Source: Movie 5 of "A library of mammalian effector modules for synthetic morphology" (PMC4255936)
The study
The authors build tetracycline-inducible gene modules, each meant to control one cell behaviour (adhesion, elective death, fusion, locomotion or proliferation), and test them in T-REx-293 cells, a human embryonic kidney line carrying the tetracycline repressor.

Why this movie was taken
It is the induced condition of a scratch assay set; companion movies show wild-type cells with and without tetracycline and the same clone without it. Clone THLOII-15 carries mouse Crk-II, a cytoskeletal signalling adaptor, with IRES-mCherry under a tetracycline-inducible promoter. At 90% confluence a strip of cells was scratched away and 1 µg/mL tetracycline added. Single greyscale panel, apparently transmitted light; no fluorescence channel is visible. LumaScope, 20x objective, 37°C, 5% CO2. One image every 10 min for 12 h, from 6 to 18 h after tetracycline (72 frames). Field about 1 mm across; no clock or scale bar in the frames shown. The blurred dark spots in the field are not identified in the paper.

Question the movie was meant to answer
How do cells on either side of the scratch behave over time when Crk-II expression is induced?

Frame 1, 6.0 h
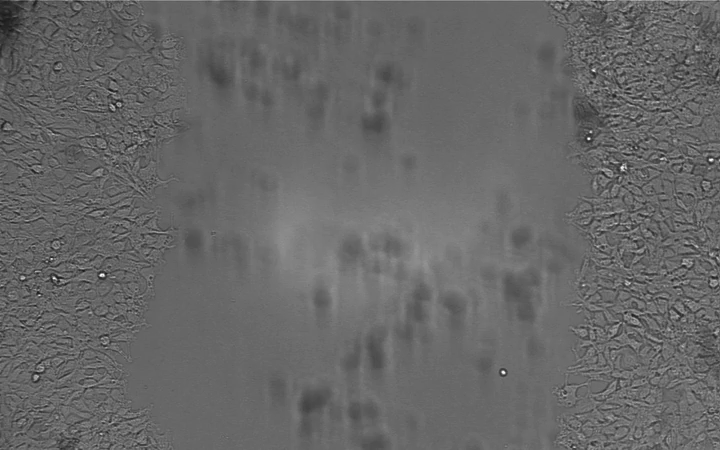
Two sheets of human embryonic kidney cells face each other across a bare strip left by the scratch, and the cells at each margin have lost neighbours on one side. In other cultured sheets, such a free edge prompts cells to extend Rac-driven, actin-rich protrusions, grip the substrate through integrins and pull forward, while cell-cell contacts hold followers to leaders. Crk-II acts in this pathway: its SH2 domain docks on tyrosine-phosphorylated p130Cas and paxillin at adhesions, and its SH3 domain recruits DOCK180, which activates Rac, and C3G, which activates Rap1. Tetracycline lifts repressor control of the transgene, so the experiment asks whether extra Crk-II makes these cells more motile.

After 6 h of tetracycline, Crk-II has probably begun to accumulate, though nothing here reports its level. The gap is still wide open, roughly 0.55 mm across. Both margins are ragged, with spindle-shaped cells pointing tapered processes into the space, so edge cells are already polarised or spread outward; one frame cannot show whether they are advancing. Behind them, elongated cells form a dense but imperfect sheet with small openings. The few bright, rounded cells could be dividing, dying or loosely attached. The blurred dark spots lie out of focus and cannot be counted as cells crossing the gap.

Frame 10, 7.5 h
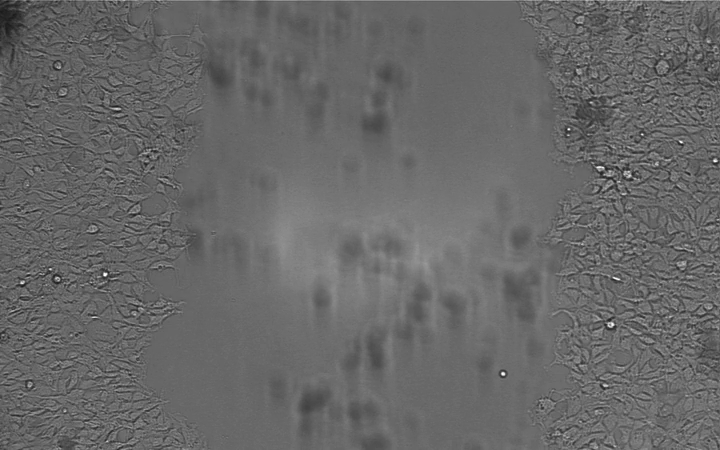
Both sheets are now advancing into the scratch. Each margin has moved forward by roughly 20–40 µm in most places, narrowing the gap to about 0.5 mm, while the blurred spots stay put, so this is cell movement, not stage drift. On one margin, cells have moved past a dark patch that lay at the edge at 6 h.

The advance is gradual and uneven. Small groups of edge cells push forward as tongues with tapered tips, while a notch below the patch lags and deepens, with bright, contracted or rounded cells collecting at its base. Cells behind the margin remain largely in contact, so the sheet is moving collectively rather than scattering. Rac-driven protrusion and integrin traction probably power this, with stronger edge cells pulling neighbours along.

Well behind the margin, a rounded cell gives way to a bright pair by 7.4 h, suggesting division, but over 1.5 h proliferation probably adds little to the advance. Whether Crk-II speeds closure needs the uninduced and wild-type movies.

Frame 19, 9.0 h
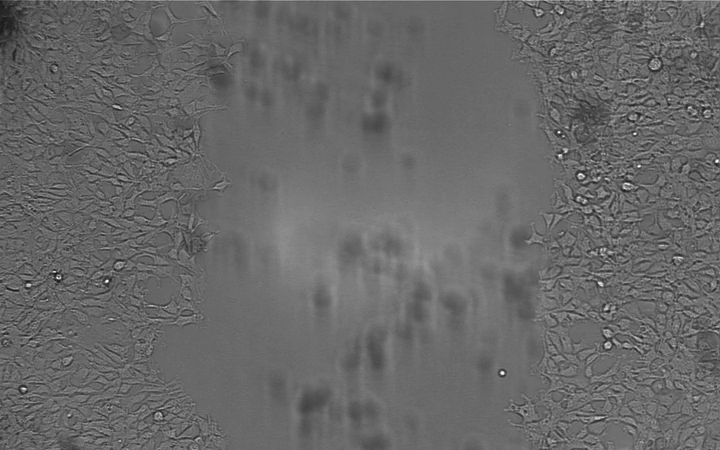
Both sheets keep advancing, but they loosen as they go: the gap narrows from about 0.5 to roughly 0.45 mm, each margin gaining some 15–40 µm in most places. Edge cells on both sides now stretch into longer spindles and forked shapes, with more bare openings between and behind them. This suggests that leaders are pulling forward faster than followers can fill in, so the sheet is spreading thinner rather than being pushed by new cells. Contacts mostly hold, so it still moves as a network.

The notch that lagged earlier has largely filled, mainly between 7.7 and 8.4 h, as neighbouring cells slid in and left its bright, rounded cells behind the new edge. On the opposite margin, tongues joined around a smaller bay, leaving a bare pocket inside the sheet, while a larger bay below still lags.

Rac-driven protrusion, perhaps boosted by Crk-II, would fit this, but ordinary scratch migration would too.

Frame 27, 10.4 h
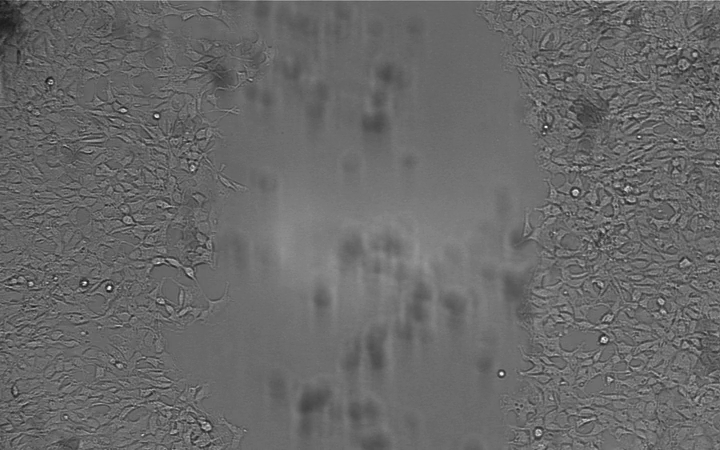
Both sheets keep advancing, but part of the left margin thins to threads as its cells round up, and some probably divide. Beside the smaller bay, two edge cells round by 9.9 h and each is a bright pair at 10.1 h. A neighbouring rim cell, still spread at 10.1 h, contracts to a bright body by 10.2 h, and the broad arch closing off the bare pocket shrinks to a thin strand that still ties this cell to a hooked leader at 10.4 h. Rounding before mitosis, which in other cells withdraws the spread margin and leaves retraction fibres, probably contributes; recoil under the leaders' tension could add to it. The joining seen earlier has therefore weakened but not clearly parted.

Elsewhere most edges gain about 5–40 µm, much of it in the tongue around that margin's dark patch, and the gap is roughly 0.42 mm wide. The opposite sheet stays more cohesive and its margin is smoother, though its prominent leader mostly reshapes its processes and gains little ground.

Deep in that sheet, an unusually large cell that had stayed rounded for at least 1.5 h breaks into several bright lobes at 9.2 h, no longer distinct by 9.4 h. A delayed, perhaps multipolar, division is likely; death is not excluded. None of this isolates a Crk-II effect.

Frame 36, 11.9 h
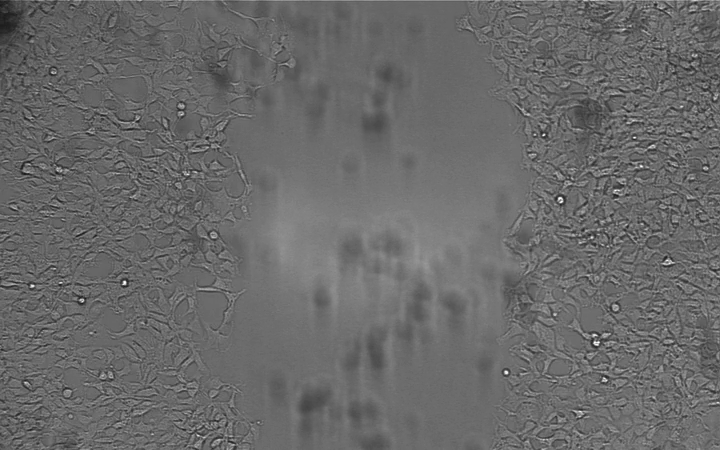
Both sheets keep closing the scratch, from roughly 0.42 to 0.36 mm, and the left rim parts and then rejoins. The contracted cell at the end of the thin strand becomes a bright pair at 10.6 h, by when the strand no longer reaches the hooked leader; rounded neighbours give a cluster of small bodies at 10.7 h, and all respread by about 11 h. Division within the rim, together with traction, probably opened it. Thin processes span the break again from about 10.7 h, and forked edge cells enclose a bare pocket by 11.6–11.9 h, so this network can rejoin after it tears.

That margin's large lagging bay advances strongly, its edge moving about 45–60 µm while most other stretches gain 15–40 µm. Cells probably enter it from its flanks as well as its base, much as the earlier notch filled. Holes persist behind this edge and some enlarge, which fits spreading under traction. The opposite sheet stays denser; its formerly slow leader and neighbours now advance around an unidentified dark spot, extending a thin process around it.

Near that sheet's dark patch, a rounded cell becomes a bright pair at 11.4 h and is no longer distinct by 11.7 h, probably division followed by respreading. Whether Crk-II contributes to this movement remains unresolved.

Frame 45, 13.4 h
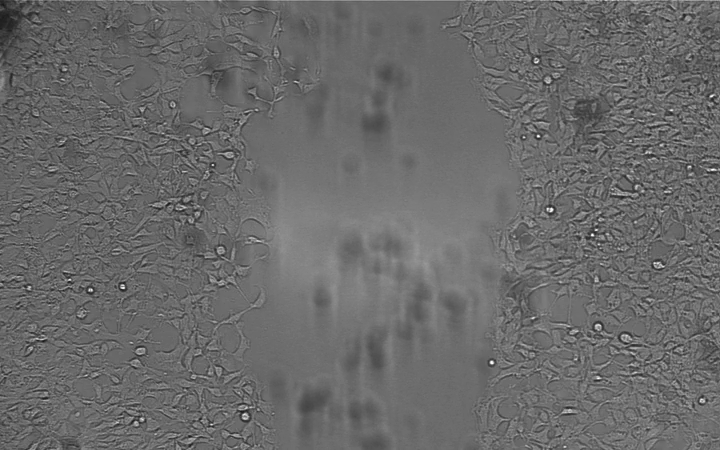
Both sheets keep closing the scratch, from roughly 0.36 to 0.31 mm, but the left margin now does more of the work, gaining about 25–45 µm along much of its length against 10–25 µm opposite. Its leaders, including the tongue beside the dark patch, draw the cells behind them into a sparse mesh of spindles and thin strands around bare spaces. One stretch barely advances while the space behind it becomes more occupied, so leader movement and follower filling alternate locally.

The opposite sheet loosens locally too: openings grow behind its edge from about 12.4–12.8 h, some crossed by thin strands, while cells continue past the fixed dark spot. Traction outpacing filling would explain this, with the strands probably stretched processes or retraction fibres.

Cells also divide within the stretched left margin: a rounded cell becomes a bright pair at 12.6 h and another at 13.3 h, both probably completing mitosis while their neighbours keep migrating. Other rounded cells have unclear fates, and a persistent cluster of bright granules in the opposite sheet could be a dying cell's remains. Sustained locomotion fits Crk-II–Rac signalling without proving it.

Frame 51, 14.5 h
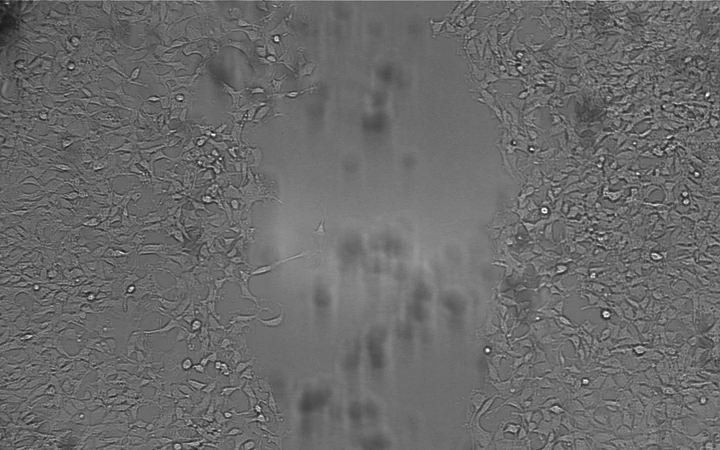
The left margin now sheds a leading cell. Two slender cells lie in tandem at the edge at 13.4 h; between 13.8 and 13.9 h the front one pulls away, leaving the spindle behind it in the sheet and, at first, a faint tether between them. It crosses bare substrate as a crescent and ends as a small, contracted body roughly 80 µm ahead of where it began. Its traction probably overcame its weakest contact; because it is so small, it could also be the torn-off front of a stretched cell. A neighbour then extends a long, straight process toward it, while the hooked leader further along the edge becomes a broad crescent, as if spreading a lamella. Advance has therefore become partly individual. Elsewhere the sheets gain only about 5–20 µm, leaving the gap near 0.29 mm.

In the opposite sheet, cells move into the strand-crossed opening and divide it by 13.9 h, although bare pockets remain, so filling partly offsets stretching. Rounded cells become pairs at 13.6 h both beside it and just behind the left edge, and flatten by 13.9 h, probably dividing. Nearby in the right sheet, the bright granules fade, consistent with dispersal or clearance of cell debris. Crk-II–Rac signalling could favour such breakaway motility, but this movie alone cannot show it.

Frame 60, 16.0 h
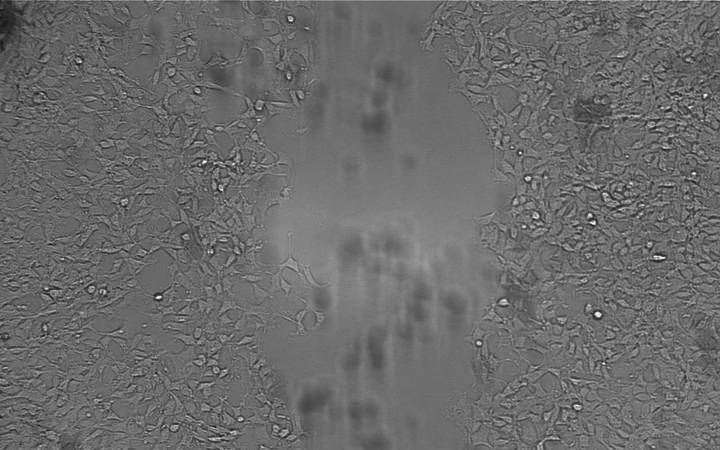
The left sheet regains its breakaway leader by moving out to it, so the separation at 14.5 h was brief. A neighbour's long process reaches the isolated cell at about 14.8 h, then shortens as the neighbour's body crawls forward some 35–40 µm along it, while the isolated cell stays nearly in place. By 15.1–15.5 h the two lie side by side ahead of the edge as branched cells, the neighbour trailing a thin tether to the sheet, and by 16.0 h other cells have joined them in a linked cluster around a bare pocket. The process probably gripped the substrate or the other cell and drew its own cell outward, so follower recruitment closed the break.

Both margins still advance, the left by about 25 µm on average and the right by about 15 µm, narrowing the gap from roughly 0.29 to 0.25 mm. The right sheet's main gains include its lagging bay, where cells point tapered processes into the scratch by 15.5–15.8 h. Behind this edge, a bright pair at 15.5 h is no longer distinct by 15.8 h, probably a division. A rounded cell beside the shrinking opening persists throughout, so rounding alone is not evidence of division. Sustained protrusion and recontact fit Crk-II signalling, but also ordinary migration.

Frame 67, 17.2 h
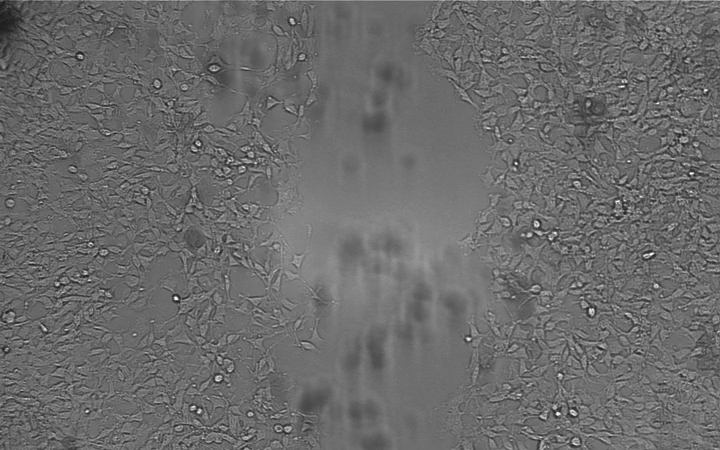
Both sheets keep closing the scratch, from roughly 0.25 to 0.22 mm at about the pace of the previous interval, near 25 µm/h, with most edges gaining about 5–25 µm. The left sheet holds on to its rejoined leaders: they remain linked around bare spaces, stretch thin tips forward and still move as a sparse network, so contacts are probably surviving the traction. Large openings persist behind them, so followers have not caught up. Opposite, a narrow tongue of cells pushes out beside the dark spot while neighbouring stretches gain little.

Cell turnover is clearer in this sheet. A rounded cell near the margin becomes a bright pair at 16.5 h and is no longer distinct by 16.8 h, probably dividing and respreading. Deeper in, a cell becomes surrounded by granules from about 16.5 h, which suggests blebbing or fragmentation during death. Other rounded cells gather near the edge by 17.0 h, their fates unclear. Division and probable death therefore accompany migration, and neither reveals Crk-II's contribution.

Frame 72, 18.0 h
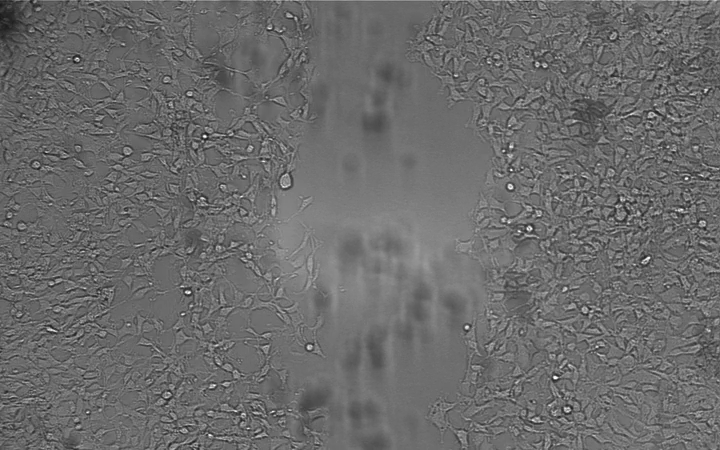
Both sheets keep creeping inward, and the scratch is still open at the end, narrowed to about 0.20 mm, with most edges gaining under about 25 µm. On the right, a very thin, broad front at the lower margin draws in its lamella and becomes more sharply outlined by 17.7–18.0 h, advancing only a few micrometres; it is consolidating rather than spreading.

On the left, edge cells lose spread shape. A large, angular one contracts to a rounded body between 17.8 and 18.0 h, and a leader further along rounds by about 17.5 h and stays so. Adhesion release before mitosis is likely, but detachment or death is possible. Near the first, a small forked leader now lies ahead with no clear link to the sheet.

Deep in the right sheet, a rounded cell becomes a pair at 17.5 h and its products flatten afterwards, probably a division. The granule-ringed cell persists, so its death remains unconfirmed.

Over 12 h the gap shrank by roughly 65%, mainly by loosely collective migration with local tearing and rejoining. In the companion movies the same clone without tetracycline closed about 25% and wild-type cells about 35%, with or without the drug. That favours an effect of induction, although each condition is one field and Crk-II itself is not seen.

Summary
Cells beside a scratch lose neighbours on one side, extend protrusions, grip the substrate and pull those behind them. In other work, Crk-II supports this by linking p130Cas and paxillin to DOCK180–Rac and C3G–Rap (PMC5053635). Here two sheets advanced from 6 to 18 h, narrowing the gap from about 0.56 to 0.20 mm without closing it. By 9 h edge cells had stretched into spindles and forks, and openings appeared between them, so leaders probably outpaced followers. The left rim thinned near 10 h as several of its cells rounded, some of them then becoming pairs, parted by 10.6 h and had re-enclosed a pocket by 11.9 h. By 13.4 h a sparse mesh led the left sheet; a leading cell broke away near 13.9 h, and a neighbour crawled out to it, so it was linked again by 16 h. The right sheet stayed denser, with smaller, changing openings. Rounded cells became pairs in several places, including the left margin, probably dividing. In the last hour, some left leaders rounded up and a thin right front drew in. Migration explains most of the narrowing.

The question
With Crk-II induced, cells on both sides move into the scratch as loosely connected networks that stretch, tear locally and rejoin. The 6.0, 9.0, 13.4, 16.0 and 18.0 h frames show the narrowing; 9.0 and 13.4 h show the loosening best. The movie answers the descriptive question clearly, except that individual fates are uncertain at this interval.

The companion movies, measured the same way, sharpen the comparison. Over 12 h the gap narrowed by about 0.36 mm here, against 0.11 mm in the same clone without tetracycline, 0.18 mm in wild-type cells with it and 0.18 mm without. Tetracycline alone therefore does not explain the faster advance, and the uninduced clone was not already fast. Loosening also stands out: bare space just behind the left margin rose from almost none to roughly 12% here, while most control margins stayed below about 4%. Crk overexpression lowers E-cadherin in A549 cells (PMC5053635), which would fit weaker contacts, but junctions are not seen here. Tandem or single leaders breaking away are not specific, because the uninduced clone also sheds one. Caution remains: one field per condition, different starting gaps, no mCherry signal confirming expression, and no pre-induction baseline.

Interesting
1. A small, bright, rounded body ahead of the right sheet stays nearly still from 6.0 h until edge cells reach it at about 11.7 h. It is then drawn roughly 10 µm back toward the sheet by 12.6 h, before being carried forward some 60 µm by 18.0 h. Rearward actin flow at the leading edge may first pull a loosely attached body inward, as with beads on lamellae, and the advancing margin then carries it. Confidence is good for the reversal and low for the cause; added inert beads, a viability dye and actin imaging would test this.

2. The left margin advances roughly 0.21 mm, the right about 0.15 mm, and only the left becomes highly porous. It did not start with more bare space, so low initial density does not obviously explain it; divisions in the thin rim and weaker contacts might. The difference is clear, its cause speculative; measuring traction, junction proteins and the effect of blocking mitosis would help.

3. Narrowing slows from about 35 µm/h before 13.4 h to about 20 µm/h after 16 h. The uninduced clone also slows, from about 10 to 7 µm/h, whereas wild-type cells without tetracycline do not, so the slowing may belong to the clone rather than to Crk-II. Stretched networks may also be limited by follower supply. Confidence is moderate for the slowing, low for its cause; replicate scratches, fresh medium and blocked proliferation could separate these.

